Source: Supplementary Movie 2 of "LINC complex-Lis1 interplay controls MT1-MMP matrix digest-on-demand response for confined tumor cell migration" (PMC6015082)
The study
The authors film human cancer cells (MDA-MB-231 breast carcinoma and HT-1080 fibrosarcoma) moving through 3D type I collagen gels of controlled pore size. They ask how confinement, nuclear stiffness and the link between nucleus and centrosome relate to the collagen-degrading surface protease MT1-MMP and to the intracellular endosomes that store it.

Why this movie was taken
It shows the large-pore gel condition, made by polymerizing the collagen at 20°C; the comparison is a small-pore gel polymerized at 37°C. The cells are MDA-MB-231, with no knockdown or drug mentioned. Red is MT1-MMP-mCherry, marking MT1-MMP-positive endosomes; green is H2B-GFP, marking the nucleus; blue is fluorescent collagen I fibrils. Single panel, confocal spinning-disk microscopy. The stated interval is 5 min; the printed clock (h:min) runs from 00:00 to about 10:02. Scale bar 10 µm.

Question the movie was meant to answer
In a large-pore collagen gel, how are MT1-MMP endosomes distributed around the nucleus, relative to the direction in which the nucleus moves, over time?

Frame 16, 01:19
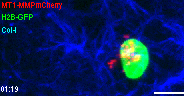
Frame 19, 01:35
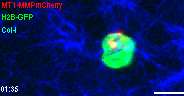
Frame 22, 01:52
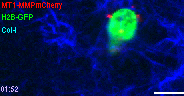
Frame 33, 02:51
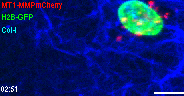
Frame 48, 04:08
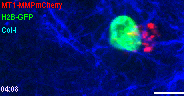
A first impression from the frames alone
The nucleus may pass the same bottleneck twice, in opposite directions, about 3 h apart. Frames: the nucleus is notched on the way up (01:35-01:46) and leaves a chromatin tail at crossing fibres at 01:52. On the way down (04:34-04:55) it becomes an hourglass, and its waist lies within roughly 2 µm of that notch and tail. The notes treat these as separate tight spots. Inference: if it is one gap, the first passage, made with endosomes mostly at or beside the front, did not open it permanently. The second passage then squeezes through a persistent or re-closed gap with the store mostly behind. This gives a within-cell comparison of front-store and rear-store passage through one pore. The second deformation also seems to last longer (about 04:18-05:05 against about 01:35-01:57).

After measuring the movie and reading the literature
Nucleus dented twice near the same collagen corner
In one filmed cancer cell, the nucleus was dented at nearly the same corner of a collagen mesh on its way up and again about three hours later on its way back, but the movie cannot show whether this was one tight hole or whether the position of the cell's collagen-cutting enzyme store mattered.

What could not be tested comes first: the movie gives no true depth, no collagen cleavage and no inhibitor step. So whether the nucleus met one real pore, and whether its enzyme store mattered, stays open. Everything rests on one nucleus and one pair of passages.

The nucleus of a breast cancer cell moves left and up through a loose collagen gel, rests at the top of the image and returns. On the way up its left side is notched (f19-21, up to 4.3 px), then it jumps forward, leaving a faint tail. On the way down a shallower notch (up to 2.9 px, f53-57) stays in place while the nucleus slides past, as if pressed on a fixed object.

Are the sites the same? In frames with freshly imaged collagen, the network around the notch registers clearly between the passages, and the notches lie 3-5 px apart, about 1.0-1.7 um. That is below the 4.2 um mean fibre spacing, and chance gives such closeness 7-9 % of the time. Against this, other landmarks give 6.6-11 px, older collagen (f17) gives about 11 px for f20, and the right-hand fibres do not align. Only the left wall is therefore matched. A third dent, at f45, lies elsewhere.

Three parts of the original claim weaken. The contours are notched mainly on one side; a detector that finds the later hourglass (0.64-0.71) gives 0.94-0.99 here, although two lobes are visible inside f55-56. Both notches last about five frames. The store is behind in pass 2, but in pass 1 nearly all red signal leaves view at the critical frames.

Collagen is refreshed only every fourth frame and is not darker beneath the nucleus, so fibres drawn beside it need not touch it.

I favour a retraced path past one local fibre corner (60 %); one two-sided pore that stayed tight is possible (15-20 %). A role for the store is unsupported: in this gel MMP inhibition changes neither nuclear deformation nor speed, so a pore left unopened would be unsurprising.

The paper prints the second deformation (Fig. 2d, 04:43) but not the first passage or reversal, and about a fifth of nuclei in this gel are deformed anyway. Repeated two-way crossing by MDA-MB-231 nuclei is known in hydrogel channels; notches around single collagen fibres are known too. Five other movies, sampled, showed no second case. Full z-stacks with collagen at every time point would decide it.

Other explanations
1. Different fibres or depths coinciding in projection, about 30 %. For: landmark-dependent distance, changing displayed pattern, unmatched right wall. Against: clear local registration peak and superimposed outlines.
2. Intrinsic nuclear shape change while turning, about 10 %. For: pass 1 notch arises as motion turns from leftward to upward and drifts about 4 px. Against: pass 2 notch is stationary.
3. Tight persistent or re-closed pore, with the store's position (front then rear) deciding the outcome, about 10 % as a causal account. Untested. Against: pass 1 store mostly out of view; fibres across the route are visible between passages in f25-45; in the 20 C gel MMP inhibition changes neither deformed-nucleus frequency nor speed (Fig. 1d, e) nor the already low cleavage (Fig. 1f), so permanent opening is not expected here.
4. Display effects. Saturation and stale collagen can alter apparent lobes and fibre contact, but not create the contour notches.

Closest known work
Nearest: PMC11338266 (opened): MDA-MB-231 nuclei repeatedly and reversibly deform crossing the same compliant hydrogel channel in both directions. Same cell line and repeated opposite passage; differs in being a made channel without MT1-MMP imaging. PMC9376816 (opened): nuclei form transient local notches around single fibres in 3D collagen; same one-sided dent, no return passage in the passages read. PMC6627020 (opened): deformation and recoil with speed peaks in collagen pores; no same-pore return in passages read. PMC6175826 and PMC6160491: abstracts seen only, on pore opening by matrix plasticity and on MT1-MMP delivery at nuclear constraints. Left as new: only one example of a likely double encounter with one site in native collagen. Seven searches gave no direct match, which is a limited search.

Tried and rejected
Width-ratio neck detector: finds the later hourglass (0.64-0.71), not these passages (0.94-0.99). Collagen-void test for depth: not significant at nearly all frames, so undecided. Whole-frame registration: inconsistent shifts between blocks, best r 0.47-0.79. Knot and right-bundle landmarks: weaken the match. f17 registration: against the match for f20. Edge sharpness as focus measure: uninformative. Longer second deformation: not supported. Notch depths after f80 in a check are unreliable (longest contour may join other objects or the image edge) and were not used.

